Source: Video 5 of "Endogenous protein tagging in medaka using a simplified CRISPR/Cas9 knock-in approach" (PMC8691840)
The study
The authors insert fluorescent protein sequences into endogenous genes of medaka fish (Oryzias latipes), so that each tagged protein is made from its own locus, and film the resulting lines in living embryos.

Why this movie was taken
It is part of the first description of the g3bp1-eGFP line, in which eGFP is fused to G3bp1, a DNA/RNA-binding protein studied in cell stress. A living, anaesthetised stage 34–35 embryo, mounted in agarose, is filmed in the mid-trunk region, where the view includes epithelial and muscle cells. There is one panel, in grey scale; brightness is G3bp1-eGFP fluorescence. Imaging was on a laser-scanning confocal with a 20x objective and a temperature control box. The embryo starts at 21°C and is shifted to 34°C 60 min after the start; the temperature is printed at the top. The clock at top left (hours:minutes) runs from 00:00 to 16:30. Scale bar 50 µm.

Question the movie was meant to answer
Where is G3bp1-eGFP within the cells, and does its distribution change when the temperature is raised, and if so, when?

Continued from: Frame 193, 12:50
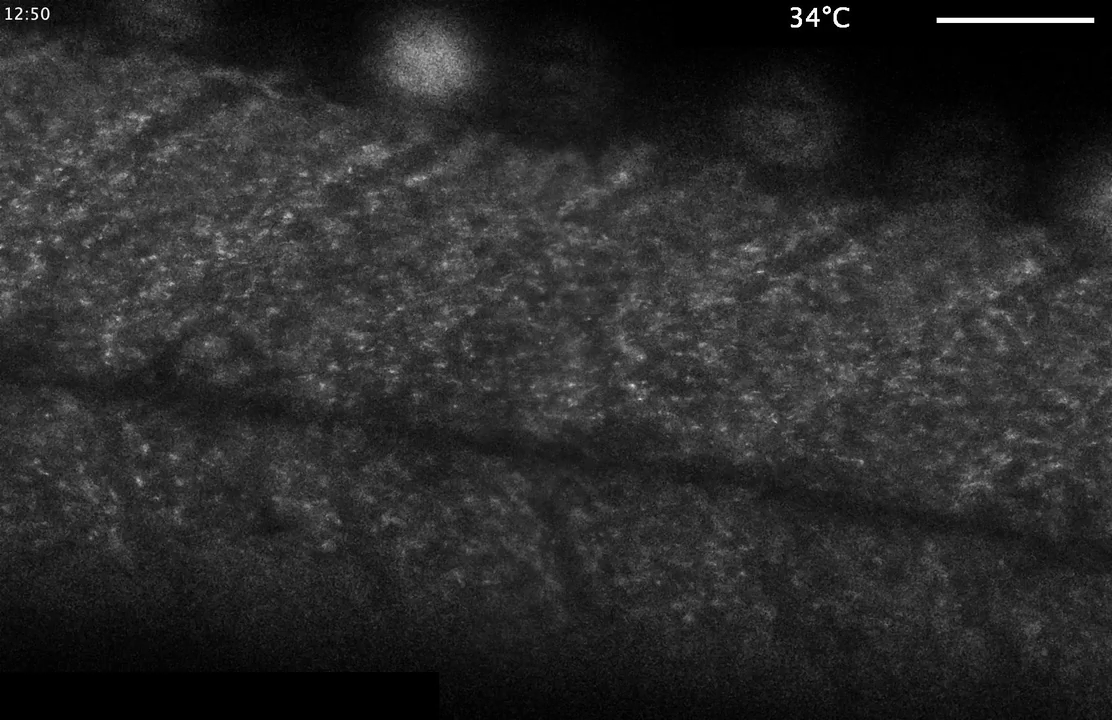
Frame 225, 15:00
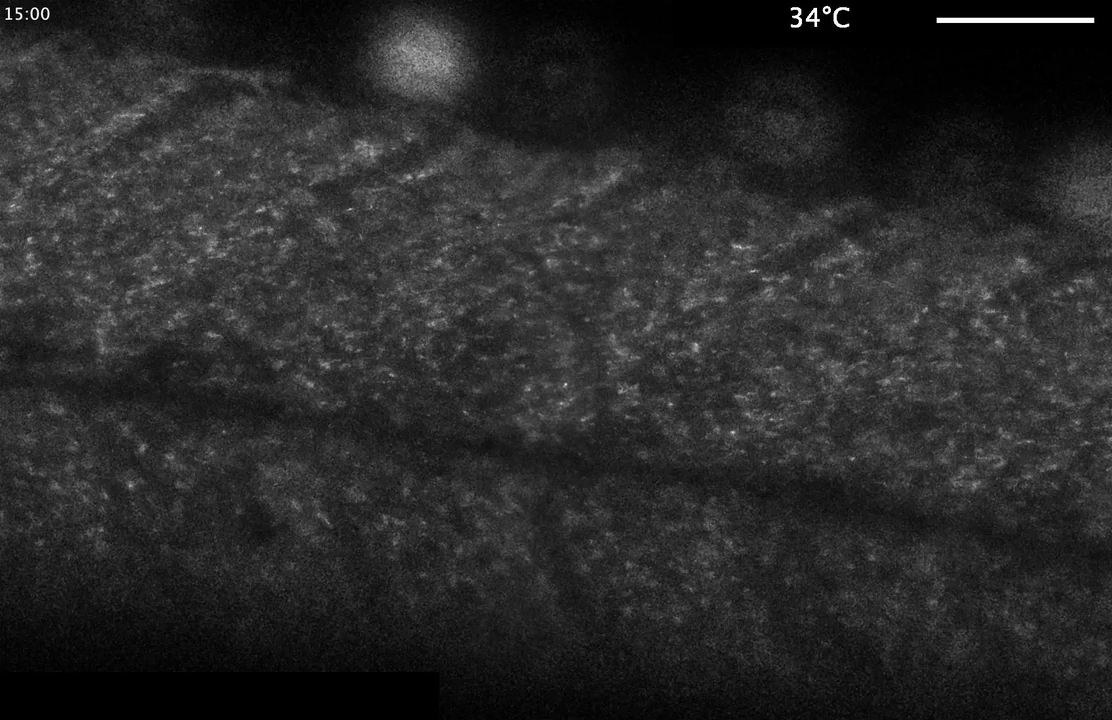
The muscle cells keep G3bp1 partly condensed fourteen hours into the warming, with no clear growth, dissolution or return to an even haze. Cells in lasting stress can restart translation or die, but the myotomes and septum stay intact and the puncta persist. Translation therefore probably remains partly slowed at a level these cells survive.

Many dorsal puncta are short dashes parallel to the fibres, and one on an oblique band, clearest from about 13:50, holds its place to 15:00. The dash shape is not a late development: the average bright mark is about 2 µm long and 1.3 µm wide, much as it was at 06:20. Free liquid granules tend to round up, so a steady elongation suggests G3bp1 squeezed between myofibrils from early on. Some marks could also be strips of cytoplasm rich in soluble G3bp1, although the soluble streaks at 21°C were broader, nearly 4 by 2 µm. The ventral grain looks softer, probably because that muscle lies further from focus.

The pale patch beside the septum shrinks between about 13:20 and 14:00, leaving a dark gap in which one compact bright mark stays in place. It was probably a cell or fibre passing through the plane; its loss doesn't indicate G3bp1 dispersing.

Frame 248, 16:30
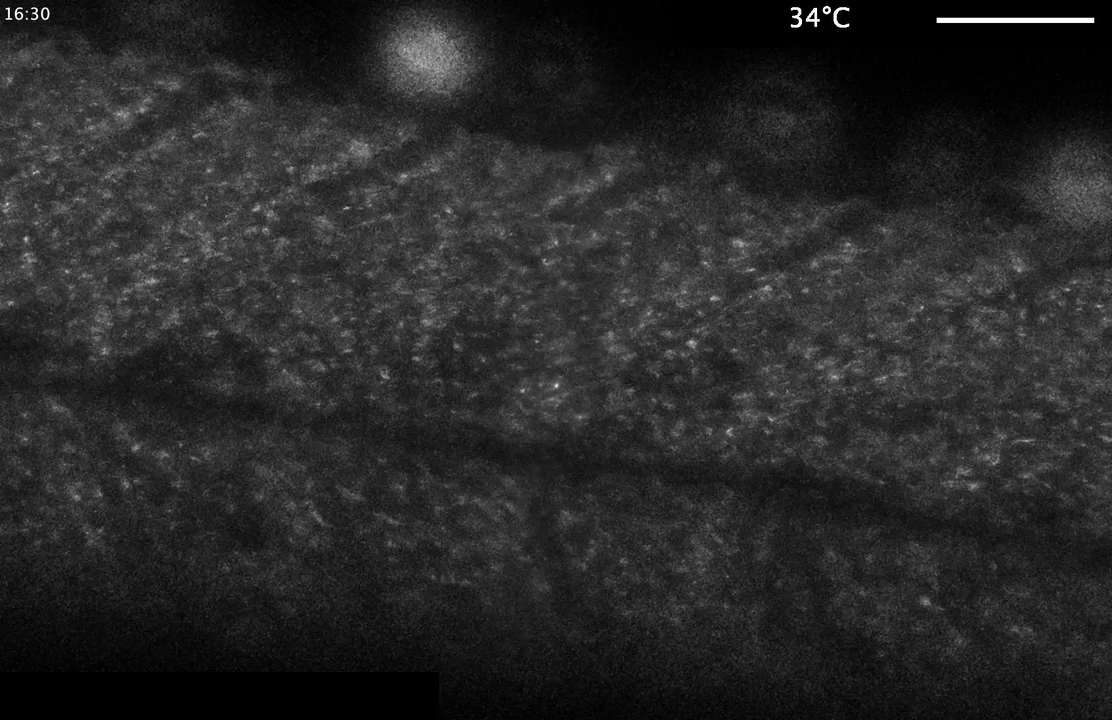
The muscle cells end the recording with G3bp1 still partly condensed after fifteen and a half hours at 34°C. Puncta and short dashes remain on both sides of the septum at an unchanged density, with no late burst of assembly and no return to the even haze. A small cluster beside one dorsal oblique band keeps its place throughout this interval, while the dashes on the neighbouring band weaken, so individual marks still differ in persistence.

Dark patches in the dorsal muscle near the septum become more distinct by 16:30. With the plane still shifting, these are more likely gaps or other fibre layers than cells losing G3bp1.

Overall, G3bp1 was diffuse before the shift. Lasting puncta began to rise a little over an hour after it, were obvious by two and a half hours, and kept increasing until about 10:30, which fits slow, sustained stress-granule formation. Without cooling or an equally long 21°C control, depth drift and muscle maturation remain possible contributors, particularly to the first puncta, which appeared just as the plane settled at a new depth. The skin's response is unresolved.

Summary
The trunk muscle cells carry G3bp1 as a soluble cytoplasmic protein. From cultured cells, it is known that slowed translation initiation exposes mRNA, which G3bp1 crosslinks into stress granules. At 21°C (00:00–01:00) G3bp1 was diffuse, faintly streaked along the fibres and low in small dark ovals that may be nuclei. It stayed so for most of the first hour after the shift to 34°C (01:50). Lasting puncta began to exceed the 21°C level at about 02:10–02:30, were obvious by eye at about 03:30 and were scattered on both sides of the septum by 04:10, while the cytoplasm between them darkened. They multiplied quickly until about 05:30 and more slowly until about 10:30. Their density then held to 16:30, without fusion or dissolution, and the myotomes stayed intact. The gradual rise suggests a heat load that builds up, followed by partly slowed translation with granule assembly and loss roughly balanced. In other work, medaka at 33°C induce hsp70 and hsp27 (PMC6502851). Neither translation nor chaperone activity was measured here, so the mechanism is inferred.

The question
The movie answers partly. In muscle, G3bp1-eGFP is cytoplasmic and diffuse at 21°C (00:00) and still so at 01:50. Its distribution does change after warming: lasting puncta rise from about 70–90 minutes after the shift (02:10–02:30), are obvious at 03:30 and clear at 06:20, and level off near 10:30 at many times the starting density. The change fits stress granules, and the puncta stand out more strongly even as the muscle's overall signal falls to about half. Their identity is not proven: there is no second granule marker, return to 21°C or equally long 21°C control. The trunk also slid about 11 µm and the plane changed depth between 01:00 and 02:20, just before the rise, so the first puncta may partly reflect a new depth. The later, continued rise is harder to explain that way, although slow depth drift went on. The epithelium was not resolved, and the plane probably left it during warming.

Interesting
1. Many puncta are short dashes parallel to the fibres, about 2 by 1.3 µm on average, and equally elongated at 06:20 and near the end. Myofibrils may confine condensates from the start and limit their fusion. I am fairly sure of the alignment, less of the cause; some dashes may be soluble G3bp1 between myofibrils. Higher-resolution stacks with a myofibril marker, plus photobleaching recovery, would test this.

2. The granular state lasts about twelve hours without visible adaptation, while individual spots differ: one dorsal spot can be followed from about 04:00 to the end, whereas others vanish within hours. In zebrafish embryos, heat-shock granules recover only partly after bleaching, so they exchange G3bp1 less freely than in cultured cells, and 35°C for six hours gave none in midbrain or retina (PMC6826007). Medaka muscle at 34°C may therefore behave differently. The lasting pattern is fairly secure, but turnover is a guess given the drift. Drift-corrected tracking, eIF2α phosphorylation and puromycin labelling over time, untagged siblings to exclude autofluorescence, and cooling would test it.

3. Elongated dorsal bodies, probably pigment cells, compacted within about ten minutes before warming. Light or handling may have triggered pigment aggregation. I am fairly sure of the early rounding, unsure of cell type and trigger. Brightfield imaging of untagged siblings under varied light, handling and anaesthetic would test this.

